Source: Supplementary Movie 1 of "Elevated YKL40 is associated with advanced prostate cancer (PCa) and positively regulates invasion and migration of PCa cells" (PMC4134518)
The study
The authors measure YKL40 in prostate cancer cell lines and patient tissue, raise or lower its level in cultured cells, and test migration, invasion and growth in soft agar.

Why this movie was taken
It belongs to the monolayer scratch assays on human LNCaP cells, comparing a stable control line expressing red fluorescent protein (RFP) with a line overexpressing YKL40. By file order this is probably the RFP control, but no label confirms which line is shown. Cells were grown to confluence on poly-ornithine, treated with mitomycin C for 2 h to limit proliferation, scratched with a 96-pin wound maker and kept in 5% charcoal-stripped serum medium. Single greyscale panel from an IncuCyte imager, 10×, one image every 2 h; printed clock runs from day 0 to day 2 (48 h). Scale bar in µm, number not legible. The paper does not explain the dark and light grey shading; no fluorescence channel is shown.

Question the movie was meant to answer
How, if at all, do the cells at the wound edges move into the scratched area over two days?

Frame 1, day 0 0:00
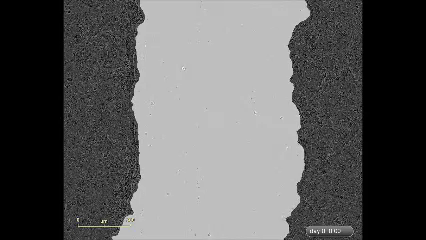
Two confluent sheets of LNCaP prostate cancer cells face each other across a freshly made wound, and the experiment asks whether the cells at its edges can move in. LNCaP cells come from a lymph-node metastasis, attach weakly to plastic and are known to be poorly motile; the poly-ornithine coat gives their negatively charged surfaces something to hold. In epithelial sheets generally, a scratch frees the edge cells from contact on one side, and they can then push out actin-driven lamellipodia, grip the substrate and pull on followers through cadherin junctions. Mitomycin C crosslinks DNA and limits division, so any closure should mostly reflect migration and spreading. Charcoal-stripped serum also removes most androgen and other steroids. The wider comparison asks whether secreted YKL40 changes this response; this line is probably the RFP control.

At time zero the densely textured areas are most likely the intact monolayers, and the smooth area between them the cleared substrate, although the even shading suggests a software mask whose edge may not trace each membrane. The wound is fully open, with only scattered specks, probably debris or a few detached cells. Its scalloped margins fit cells torn away in clumps by the pin, not protrusion, since no time has passed for migration.

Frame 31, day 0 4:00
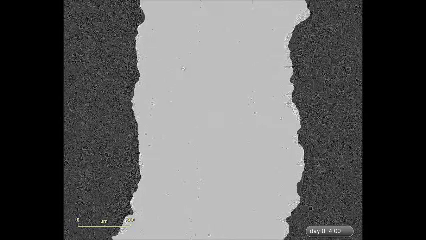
The edge cells have probably begun to spread into the wound, but only just. By 2 h a faint grainy fringe lies on the wound side of the right-hand margin, and by 4 h it is clearer in several stretches of that margin, with a thinner rim in places along the opposite one. The fringe is patchy and stays attached to the sheets, which suggests early lamellipodial spreading by some edge cells; individual membranes cannot be resolved. A lag of this kind is common after scratching, while torn edges reseal and the cells rebuild actin and adhesions. Parallel ridges just inside the left-hand margin at time zero have faded, perhaps because a curled or loosened edge settled back down.

The dark outline has kept its exact shape, so I would correct my earlier reading: it is probably the fixed time-zero wound boundary, and advance must be judged from texture appearing beyond it. The wound's interior remains empty of migrating cells.

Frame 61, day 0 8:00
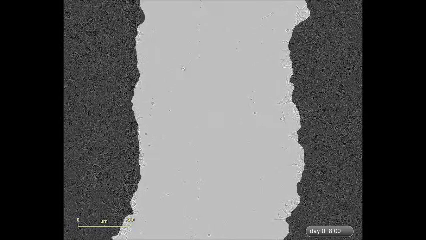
The edge cells are now extending further into the wound, still mainly by spreading from the sheet. Along the right-hand margin the textured fringe has broadened and joined up since 4 h. It is clearest in the scalloped recesses near the top and bottom, where edge cells probably push into the space that the torn clumps left. The opposite margin has gained only a thin, interrupted rim, so the two sheets are responding unequally, perhaps because the pin left different edge damage or adhesion.

Fine, short lines project from the right-hand fringe, most clearly in the lower recess. They may be slender processes, which LNCaP cells are known to make, but some horizontal ones came and went and could be compression artefacts. In other epithelia, Rac-driven actin assembly and new integrin adhesions power this kind of advance; neither is visible here.

Well ahead of the top recess, a thin slanted line appeared at 6 h in a single step and has since stayed put, with smooth ground between it and the sheet. No cell was seen crossing that ground, so a loose elongated cell or a fibre probably settled there. No edge cell has clearly broken away, and the older scattered specks hardly move, as debris would.

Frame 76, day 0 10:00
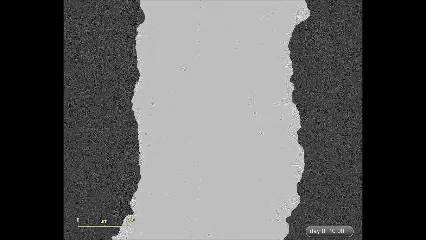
The edge cells on the right-hand side keep advancing, and one small group is now reaching ahead of its neighbours. About midway along that margin, a projection already present at 8 h has lengthened into a tapered point with a broad base still joined to the sheet. Because it persisted and grew in the same place, it is more likely a real cell process than the compression artefact I allowed for earlier. It could be one elongating edge cell or a few cells moving together, and traction at the tip probably helps draw the base forward.

The fringe has also filled in above and below it, and cells in the lower recess reach slightly further out, so spreading is slow but fairly steady. The opposite sheet has barely changed. A bright particle newly seen in the wound has no visible link to the margin, so it is probably a settled loose cell or debris, not a migrant.

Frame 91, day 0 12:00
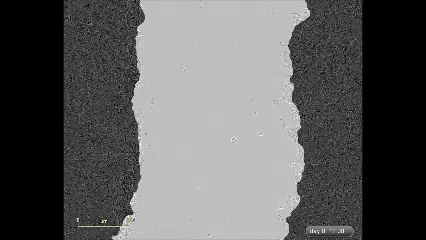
The edge cells now advance on a broader front, with neighbours filling in around the earlier leading point instead of that point racing ahead. On the right-hand side, the tapered projection reaches about as far as it did at 10 h, but it looks blunter and the fringe around its base is wider. This fits a process whose tip has paused while the cell body or adjacent cells spread up behind it, although retraction and re-spreading within the 2 h gap would look similar. In the lower recess the fringe now has a rounded, more defined front, probably a few cells spreading together while still attached to the sheet.

The opposite sheet has begun to contribute slightly more, its thin rim filling in within the shallow recesses, but it still lags. A new round, ring-like body in mid-wound appeared without any path from either edge, so it is probably a loose rounded cell that drifted in, not a migrant.

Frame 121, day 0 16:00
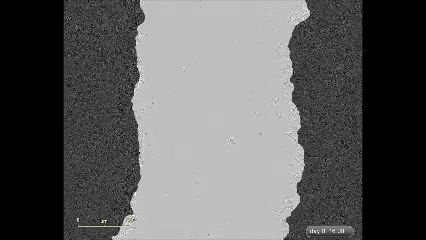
The right-hand edge cells keep moving into the wound, now through several separate leading points, and one or two cells may be loosening from their neighbours. The tapered process midway along that margin has swung from nearly straight ahead to a slanted, spindle-like shape by 14 h. At 16 h its tip reaches only slightly further, and smoother ground partly separates it from the fringe. A single cell reorienting while its rear contacts thin would fit, but a flat, low-contrast connection could still be there, so I would not call it detached.

Just below it, a compact body appeared by 14 h on smooth ground beyond the fringe and is still separate at 16 h. At 12 h only a fixed speck lay there, with a short extension of the fringe pointing toward it. An edge cell that moved out is therefore likely, though a loose cell settling would look similar.

Above these, the fringe has spread clearly further. Below, a new pointed cluster has formed, and the lower recess sends out finer processes. This unevenness suggests weakly coordinated cells that each probe the substrate, rather than one tightly coupled front. The opposite sheet gains only slightly.

The rounded body in mid-wound has become irregular but moved little, so it may be a loose cell that has weakly attached.

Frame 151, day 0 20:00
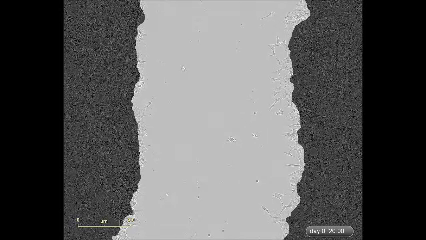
The right-hand edge cells are still gaining ground, now by sending out long, sometimes branched processes instead of only widening their fringe. The clearest gain is in the upper part of that margin, where the compact fringe at 16 h has become angular, branching extensions by 20 h. Smoother ground lies between these extensions and the sheet; this could be thinly spread cytoplasm with little contrast, or real gaps between elongated cells. In the lower recess, a slanted process has also lengthened steadily into the wound.

The tapered process midway has hardly moved its tip, and at 18 h a thin line joined it to the fringe, so the loosening I suggested at 16 h is not supported. It probably stayed anchored while its neighbours caught up.

The opposite sheet still lags, but a short slanted process has appeared in its central recess. The irregular body in mid-wound has become flatter and wider without travelling, which fits a loose cell attaching, though debris remains possible. Most of the wound is still open.

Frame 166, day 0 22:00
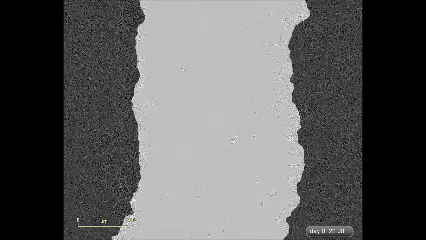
The right-hand edge cells are now reshaping as much as advancing, which fits elongated cells that extend and withdraw processes rather than a steadily moving front. In the upper part of that margin, one thin process reaches further into the wound than at 20 h, while others nearby have shortened or been rearranged. The smooth ground behind them persists. The tapered process midway has kept its tip in place, so it still looks anchored.

The lower recess changed most: the long slanted process is gone, leaving a compact body near its former tip, with another angular patch above it. A cell may have pulled its rear toward a gripped front, probably by actomyosin contraction, and so begun to separate. A thin, low-contrast link to the sheet could remain.

The opposite sheet's central process has turned more directly into the wound, with little gain. The mid-wound body has become compact and angular again with only a slight shift, making a weakly attached live cell more likely than debris.

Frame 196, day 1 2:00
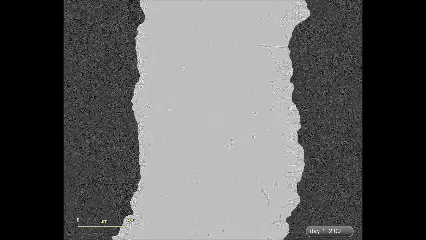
The right-hand edge cells are still mostly remodelling, but individual cells may now be leaving the sheet. In the lower recess, the compact body and angular patch seen at 22 h have been reshaped into a slender spindle lying roughly along the margin, with a small rounded body beside it. Smooth ground separates both from the sheet, which strengthens the case for separation. The spindle's sideways axis suggests an undirected search for grip.

In the upper part of that margin, branching processes outlined a smooth patch at 0 h, then one became a long, straight strand by 2 h. Straightening fits tension between an anchored tip and the sheet, probably from actomyosin. Midway, the slanted process lengthened by 0 h, then lost its visible link to the sheet. A small body beside it has shifted steadily outward and along the margin, perhaps a cell or shed fragment.

The top recess has filled in, so sheet spreading continues. The opposite sheet barely gains, and the mid-wound body changes shape more than position.

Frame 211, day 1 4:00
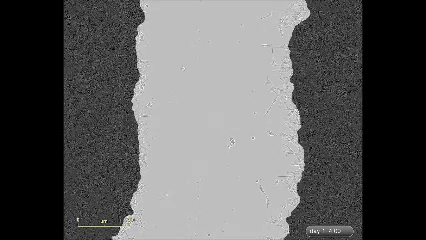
The right-hand edge cells are mainly re-tensioning processes they already have, while the sheet behind them adds a small step. Midway, the slanted process is again a long line running back to the fringe, while its tip has barely moved. The link lost at 2 h was therefore probably too thin to see, and the cell likely remains attached. Above it, the long straight strand has faded in its middle and its tip has drawn back slightly. Its side branch has straightened and its base now lies further into the wound, as if pull has shifted to this second anchor, though thinning cytoplasm could look similar.

In the lower recess, the spindle has lengthened along the margin. Its rounded companion has kept its place while the spreading fringe came up to it, so the sheet seems to be reabsorbing a cell that stood just ahead. The small body midway has elongated and kept shifting along the margin, which makes a live cell likelier than a fragment.

The fringe on this side deepened by roughly 1% of the gap width or less in these 2 h. The opposite rim gained less but has a new short process. Most of the wound remains open.

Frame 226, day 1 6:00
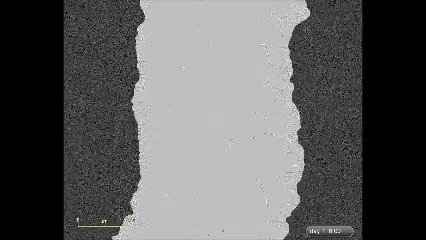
Some leading cells on the right-hand side are now creeping forward as their links to the sheet thin. In the upper part of that margin, the straight strand and its side branch have become one bent process, with its outer tip slightly further into the wound and its base curving back to the sheet. This supports the shift of pull to a second anchor: the old link probably let go and its slack was taken up, although the strand could simply have thinned beyond visibility.

Midway, the slanted process has broken in its middle. Its front part now stands apart as a spindle whose tip lies a little further along and into the wound, so this cell may be separating rather than just pivoting. Just below, the small body that has been shifting along the margin since day 0 has lengthened into a process pointing into the wound, with a faint trail to the fringe. It has probably touched the sheet again, or was tethered all along by something too thin to see.

The spindle in the lower recess holds its place. On the opposite sheet, the short process of 4 h is fainter but still in the same place, so it has held its grip, and the rim around it is slightly wider.

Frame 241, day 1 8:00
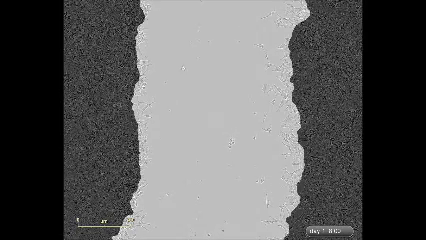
The leading cells on the right-hand side are drawing in or thinning their rear links, and one front has moved further out. In the upper part of that margin, the outer end of the bent process has advanced into the wound by about 3% of the gap width, while its link back to the branched base has become faint and broken. A cell that holds at the front and thins at the rear would look like this. Just below midway, the process that pointed into the wound has become a small compact patch and its trail to the sheet is gone. In the lower recess, the spindle now shows as a compact body at its upper end, beside a fixed speck, and a short line at its lower end. Actomyosin contraction toward a gripped end could explain these shortenings. However, texture was refreshed across the whole frame at once, so some breaks may be compression, and none proves detachment.

On the opposite sheet, the central process is now a thinner, straighter slanted line, and the rim above it is slightly fuller, so slow spreading continues there too. The mid-wound body stays put. Most of the gap remains open after 32 h, consistent with poor LNCaP motility.

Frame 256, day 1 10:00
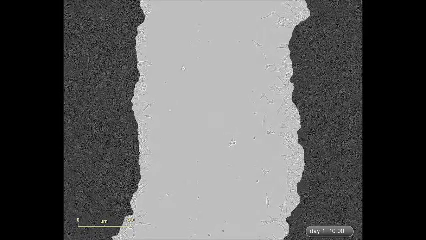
The leading cells on the right-hand side are still shuffling and re-gripping, while the sheets behind them creep forward by only a fraction of a percent of the gap in 2 h. In the lower recess, the compact body now lies further up along the margin and slightly nearer the sheet, while the speck it lay beside, present since 18 h, and the short line below have stayed put. Body and line are therefore probably separate cells, not two ends of one contracting spindle as I suggested at 8 h. If the body is the same cell, it is crawling, but not into the wound.

Midway, the small compact patch has also shifted slightly back toward the sheet, and the fragments above it now form an angular, branched process. Pull toward a rear anchor would fit, though refreshed texture could mimic part of this.

In the upper part of that margin, the outer body is again a short slanted process that keeps its forward position. On the opposite sheet, one short process above the central recess is more distinct, while the slanted line is unchanged. Individual leaders lack a shared direction, although the sheets as a whole still edge inward.

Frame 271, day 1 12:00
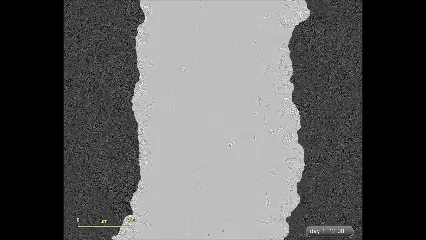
The left-hand sheet makes the clearer gain in this interval, while the right-hand leaders reconnect and pull on existing processes. The left rim has widened along much of its length by a little over half a percent of the gap, and its two processes keep their reach, so rows of cells seem to be spreading up behind them.

In the upper part of the right-hand margin, a thin line again runs from the outer process back toward the branched base, with the outer tip nearly unmoved. This weakens my 6 h idea that the old link had let go; the cell more likely stayed anchored through a thin tether that drops in and out of visibility. In the top recess, a line now joins the sheet to the slanted body that has lain ahead of it since day 0 6:00. Edge cells have apparently reached that body, which makes a settled cell likelier than a fibre. Just below midway, the compact patch has lengthened into a process reaching back to the fringe, as if a cell has re-extended its rear or touched a neighbour.

In the lower recess, the compact body has shifted again, now clearly toward the sheet, and looks smaller. If it is one cell, it is returning rather than invading, perhaps drawn by a residual tether. The short line below it holds still, while a process near the bottom of the margin reaches slightly further out. The gap stays mostly open.

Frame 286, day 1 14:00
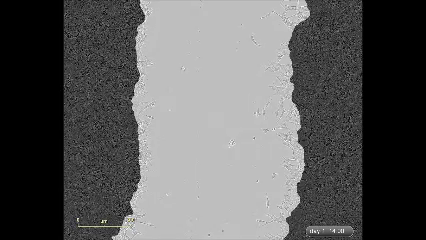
The right-hand edge cells are still shifting between stretched and shortened states, with almost no net gain for the front. In the upper part of that margin, the thin line seen at 12 h is gone. The outer process now stands apart as a short spindle, its outer tip very slightly further into the wound. Either the tether has let go and the cell is on its own, or the link has again thinned beyond visibility, as it did before; only clear movement away from the sheet would decide it.

Midway, the long process that ran along the margin has collapsed into a compact, forked cluster, as contraction toward a gripped site would produce. Just below, the process has reached slightly further outward while still trailing to the fringe.

The lower recess's compact body has moved only a little, away from its earlier course, so its return to the sheet has stalled. On the opposite sheet, the slanted process is clearer and marginally longer, but that rim barely advances, and most of the wound remains open.

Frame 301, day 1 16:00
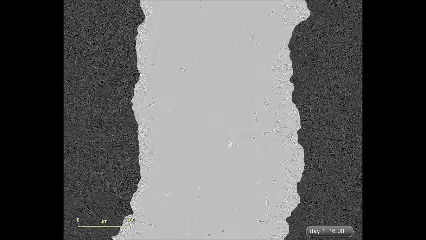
The edge cells are now mostly shortening weakly held processes, while the firmly gripped ones persist, so the wound gains no visible closure. On the left-hand sheet, the short process above the central recess has lost its shaft, leaving a speck near its former tip. Either the cell has drawn back, or the tip still holds and the shaft has thinned below visibility. The slanted process below it keeps its reach, as expected of an anchored one.

On the right-hand side, the branched base in the upper part of the margin has drawn back toward the sheet, while the outer spindle has lengthened slightly without moving away. It is therefore stretching in place, and detachment remains unproven, though no link has been visible since 14:00. Midway, the forked cluster now appears as two separate bodies, and the process below has shortened with its trail broken. Contraction would explain both, but texture was refreshed across the whole frame, so faint links may simply be lost. The lower recess's short line holds still.

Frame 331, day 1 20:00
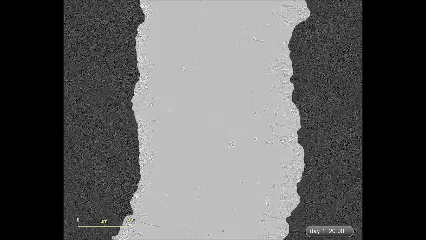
Both sheets step forward again after standing almost still from 12:00 to 16:00, each gaining about 1% of the gap width in 4 h. The left rim has thickened, its slanted process reaches slightly further and short processes above and below it are more distinct, so that sheet is following its leaders. The right-hand fringe has deepened as well, while leaders ahead of it still pivot around gripped sites.

In the upper part of the right-hand margin, the outer spindle shortened to a compact body by 18 h, then re-extended at 20 h as a bent process pointing back toward the sheet. Its outer end hardly moved, so it probably let go at the rear, contracted, and probed for new grip; it is still not travelling away. In the top recess, the slanted body now linked to the sheet has swung along the margin and drawn back, as if pulled by its new contact.

Midway, the outermost body was replaced at 18 h by a long, thin line reaching back to the sheet from about the same outer position, and by 20 h that line had withdrawn to a nearer tip. A cell that stretched, touched its neighbours and retracted would fit. The speck left there is older debris. Just below, the compact body also regained a trail to the fringe.

The mid-wound body has rounded up in place, as expected of weak attachment.

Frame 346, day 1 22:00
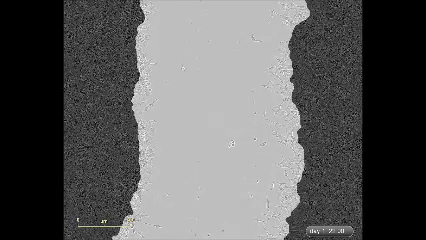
The left-hand sheet continues its slow spread, by about half a percent of the gap in 2 h, while the right-hand front is nearly still and its leaders reshape around fixed grip sites. In the upper part of the right-hand margin, the outer process is now a sharper hook: one arm lengthens along the margin while the bend stays put. A cell probing sideways from a held site would do this, and it still is not travelling inward.

Just below midway, the process trailing toward the sheet has shortened to a compact body at its wound-side end, with the trail gone. The cell has probably pulled in its rear toward a gripped front, the reverse of the earlier retractions, though the link could be too faint to see. It is the same small body followed since day 0 and now lies further out than at any earlier time, so it is moving, slowly, partly along the margin and partly inward. Above it, the long looping processes have broken up into shorter ones, while a thin process below is more distinct.

The opposite sheet's slanted process keeps its length and angle, so it remains anchored as the rim fills in behind it. The mid-wound body is angular again without travelling. After 46 h, most of the gap remains open.

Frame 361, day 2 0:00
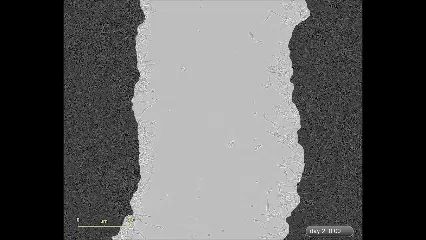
The edge cells are still extending and re-gripping at 48 h, but neither front makes a clear step inward in this interval. In the upper part of the right-hand margin, the outer process's hook has become a longer, thicker arm along the margin while its base stays put, so that cell is again stretching from a held site. In the top recess, an angular process has reappeared where one drew back earlier. Just below midway, the compact body has lengthened into a slanted spindle slightly further into the wound, which fits renewed protrusion after pulling in its rear. It has no visible link to the sheet. The opposite sheet's slanted process is sharper at an unchanged angle, and faint short lines have appeared lower on that rim.

Over two days, then, the sheets spread slowly throughout. The right-hand one moved fastest in the first 8 h and then slowed, while the left-hand one started late and kept an almost steady pace to the end. Each 2 h step was too small to stand out, but together they filled a little under a fifth of the gap, and about four-fifths remains free of the sheets. This is consistent with weakly adherent, poorly motile LNCaP cells. Whether YKL40 changes it cannot be judged without the labelled comparison line.

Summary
Wounding freed the edge cells of two LNCaP sheets on one side. They probably advanced by actin-driven protrusion, grip on the poly-ornithine coat and actomyosin pull, though none of these molecules is visible. The gap began empty (day 0 0:00). A patchy fringe spread from the right-hand sheet by 4 h and became nearly continuous by 8 h, while the opposite sheet lagged. From 10 to 20 h, tapered and branched processes led the right-hand front. From about 22 h, these leaders repeatedly lengthened, shortened and pivoted around held sites, and a few came to stand apart from the sheet.

Behind them the sheets kept spreading. The right-hand fringe gained about a third of its final depth in the first 8 h, then slowed. The left-hand rim advanced at a nearly even pace and was three to four times as wide at 48 h as at 16 h. Both paused around day 1 12:00 to 16:00 or slowed strongly, then moved again by 20:00. About four-fifths of the gap stayed free of the sheets, slightly less if the cells ahead of them are counted.

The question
The edge cells move in slowly, mostly as attached sheets, with thin, weakly coordinated leaders ahead of them. The right-hand sheet leads and the left-hand one follows later. The best case for a separated cell is a small body just below midway on the right. It stood clear of the fringe from 14 h and by 48 h had moved inward by about an eighth of the gap and further along the margin, with occasional links back. None crossed the gap.

The movie shows the advance beyond the fixed starting outline clearly when widely spaced times are compared; single 2 h steps are under 1% of the gap. The shading, compression and 2 h interval hide membranes, cell identities and any divisions that escaped mitomycin C. It cannot show YKL40's effect: three companion movies in the same format, also unlabelled, filled between about a tenth and a third of their gaps.

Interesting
Slow closure may owe something to the coat. In another IncuCyte scratch study, poly-ornithine strengthened LNCaP attachment but lowered wound filling by about a third at 36 h compared with uncoated plastic, with many filopodia (PMC4223027). Strong grip could explain leaders that pivot around held sites here. I have moderate confidence; test with the same line on laminin, which sped LNCaP migration in that study.

Long, branched processes became common after 16 h. Charcoal-stripped serum can make LNCaP cells neuroendocrine-like, but one study reports neurite outgrowth at 8 days (PMC7349866), well beyond this movie. That makes wounding, the coat, mitomycin C or normal LNCaP shape better first guesses. Test by adding back androgen and staining for neuron-specific enolase and βIII-tubulin.

The left-hand sheet also started later than the right in all three companion movies, so a chance injury to this edge is unlikely. The wound tool may damage or lift one side more, or the drawn starting outline may sit slightly off on one side. I am fairly sure of the delay, not its cause. Test by turning the plate before scratching and staining dead cells.

The mid-wound body, probably a loose cell, changed shape from 16 to 48 h but hardly travelled, whereas the body near the right-hand margin did travel and repeatedly touched the sheet. Perhaps contact with neighbours helps these cells move, or the mid-wound one was damaged. Confidence is low from one object each. Test by tracking labelled single cells on the same coating, with and without E-cadherin blockade.

